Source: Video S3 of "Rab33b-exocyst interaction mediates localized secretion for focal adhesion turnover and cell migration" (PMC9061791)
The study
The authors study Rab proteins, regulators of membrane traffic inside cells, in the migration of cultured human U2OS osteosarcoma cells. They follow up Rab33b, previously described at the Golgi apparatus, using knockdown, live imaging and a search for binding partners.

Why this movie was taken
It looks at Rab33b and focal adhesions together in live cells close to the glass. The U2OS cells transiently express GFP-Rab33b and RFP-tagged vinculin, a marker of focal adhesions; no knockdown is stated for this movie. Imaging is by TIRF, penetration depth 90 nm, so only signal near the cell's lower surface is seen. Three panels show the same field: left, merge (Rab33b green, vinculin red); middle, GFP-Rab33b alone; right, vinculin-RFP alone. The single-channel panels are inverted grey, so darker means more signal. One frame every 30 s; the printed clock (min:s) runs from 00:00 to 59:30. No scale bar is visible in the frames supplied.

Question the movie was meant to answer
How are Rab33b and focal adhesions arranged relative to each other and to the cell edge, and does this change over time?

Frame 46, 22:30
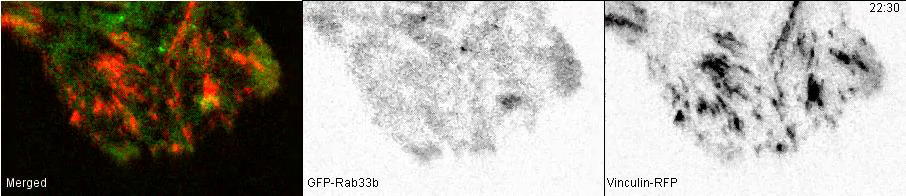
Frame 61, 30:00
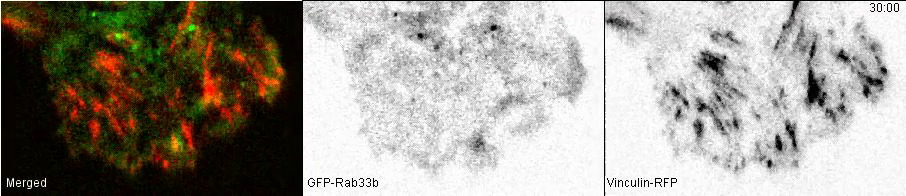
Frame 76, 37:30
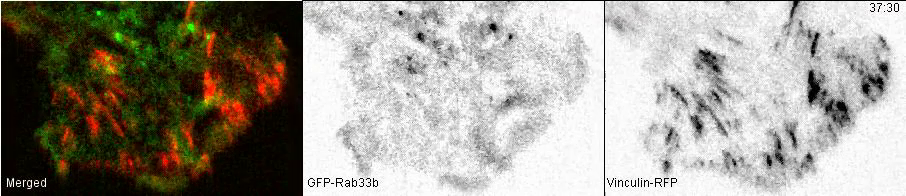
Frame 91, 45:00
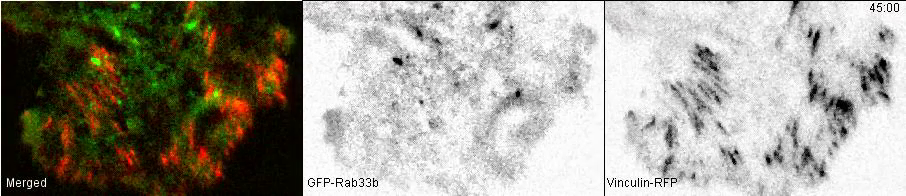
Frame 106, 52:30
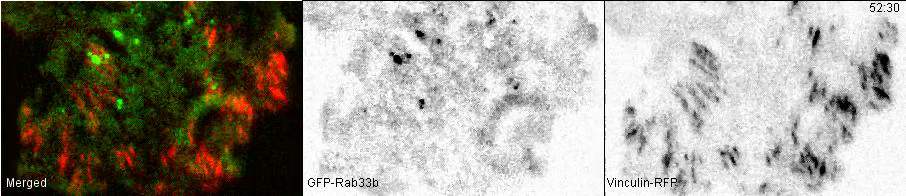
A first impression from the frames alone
An earlier Rab33b punctum sits at a shortening linear adhesion, before the two resident sites in the notes. Seen: a bright Rab33b punctum lies on or beside the long linear vinculin streak by about 28:30 and appears at nearly the same place in successive sampled frames to about 45:00. Over that time the streak shortens to a small remnant. A second punctum near the inner end of the neighbouring streak is visible from about 34:00 to 44:00. Inference: long residence beside dissolving adhesions may be a repeated behaviour rather than two late coincidences. The sites seem to favour inner ends, where stress fibres would attach. The notes mention only residents from about 42:00.

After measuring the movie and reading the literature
Rab33b spots linger beside some adhesions
In one spreading human cancer cell, a spot of the transport protein Rab33b stays for nearly half an hour beside a fading attachment site, and some other spots also linger near attachments, but a small comparison found no faster fading of attachments that have a spot.

First, what is missing: one cell, no second marker, no height-matched control and 30 s sampling. Identity of the spots, and any cause, are untested.

A U2OS cell pushes out a protrusion while older interior adhesions fade. The reader noticed a Rab33b punctum beside one long vinculin streak and another at the neighbouring streak. Both are there (2 of 2). The first is followed from frame 48 to 102, 27 minutes, above threshold in 53 of 55 frames; the second in 41 of 41 frames, 67-107. Drift and misregistration are negligible.

Details need correction. The first punctum lies beside the streak, and its median distance of 4.1 pixels misses my 3-pixel criterion. The streak runs out of the field, so its shrinkage to a remnant is partly the crop. The second punctum moves with the inner tip of its streak until about frame 92 and then ahead of it.

Is this repeated? Partly. Of 20 tracks with at least ten detections, 11 lie within 3 pixels of a plaque, against 24% for displaced copies, p=0.003. For the 12 longest the count is 6, p=0.068, and dwell does not lengthen with nearness. Diffuse GFP is also brighter over plaques, so close membrane or bleed-through may explain some or all of the enrichment. Inner-end preference was not found, by a weak test.

Is the punctum tied to dissolution? A small comparison says no: among larger interior plaques, ten-minute retention is 0.74 with and 0.73 without a punctum, 15 against 15, p=0.93. An earlier apparent protection came with small plaques included. The streak fades from its outer end, starting before or around the punctum's arrival, and the front does not stop at it. But at the punctum's own position vinculin falls only later, from about frame 66, and recession is slower after the front passes, at 3 of 3 thresholds. One site cannot settle local cause or protection.

Of three other movies, one gives weak support: in Video S4 a Rab33b peak stays near one shrinking adhesion in 11 of 11 frames. Two are too short.

The paper reads the movie as delivery to growing adhesions. Fig. S2 shows this field, with arrows on some of these puncta, and plots vesicle number; I found no dwell or loss measurement. Rab6 carriers are described as stalling briefly at adhesions and vanishing. The 27-minute residence of one punctum is the modest addition.

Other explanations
1. Puncta drive local dissolution: not supported by 15 vs 15 retention (p=0.93); order at P1's own position is compatible with it. The paper's knockdown raises disassembly 40%, the opposite direction. About 0.1.
2. Puncta protect plaques: a first test favoured it overall (0.84 vs 0.68, p=0.044), at 25-45 px from the edge (p=0.0099) and deeper (p=0.0017); lost when small plaques were excluded (p=0.93). Slowing of streak 1 after P1 fits it, n=1. About 0.12.
3. Visibility effect: TIRF favours puncta where the membrane is close to glass, or RFP bleeds into GFP. Diffuse GFP is higher on plaques (51.8-72.4) than off (32.7-39.9). It may explain part or all of the enrichment, though not the persistence. About 0.4 as a contributor.
4. Successive vesicles at one docking site: small steps argue against it; 30 s sampling cannot exclude it. About 0.2.
5. Autophagy-related membrane (RAB33B-ATG16L1, PMC8496732, abstract only): no marker, cannot be told.
6. Overexpression aggregates: cannot be excluded, about 0.15.
Rivals overlap; the numbers are not a partition.

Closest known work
Nearest opened: PMC9061791 (source, passages) - puncta near adhesions in this very cell; left as new is only the measured residence (27 min for one punctum) and the 15 vs 15 loss comparison.
PMC6070338 (opened): TIRF of GFP-Rab6A and paxillin; vesicles 'stalled for a short period of time and then rapidly disappeared'. Same: Rab carriers pause at adhesions. Differs: short stall, different Rab.
PMC6605799 (opened): RAB6-dependent exocytosis hotspots beside adhesions, not at all of them. Differs in cargo and timescale.
PMC8689057 (review, opened): autophagosomes colocalise with adhesions; NBR1 and turnover. Its primary paper, PMC4772495, could not be opened.
PMC11217342 (abstract only): centripetal sliding and disassembly after microtubule withdrawal; another route to sliding like streak 2.
PMC8496732 (abstract only): RAB33B recruits ATG16L1; no adhesions in the abstract.

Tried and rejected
Protection of plaques: p=0.044 overall and 0.0017-0.0099 by depth, gone for plaques >=80 px (p=0.93). Longer dwell nearer plaques: Spearman -0.06, p=0.60. Nearness of the longest tracks by the 3-px criterion: 6 of 12, p=0.068. Inner-end preference: axial medians from -0.86 to +1.24 over 14 tracks, many near 0; the inward direction is set from the visible edge and has the wrong sign by eye for streak 2, so the test is weak: not supported, not excluded. Co-movement of puncta and vinculin: r=0.04 in y, 0.19 in x, 33 windows. Arrest of streak 1 at P1: no arrest, but slower recession after it at 3 of 3 thresholds, size threshold-dependent. Bleaching as the whole cause of plaque loss: not favoured, since peripheral plaque signal is nearly steady after frame 21, though mean vinculin in the cell falls.

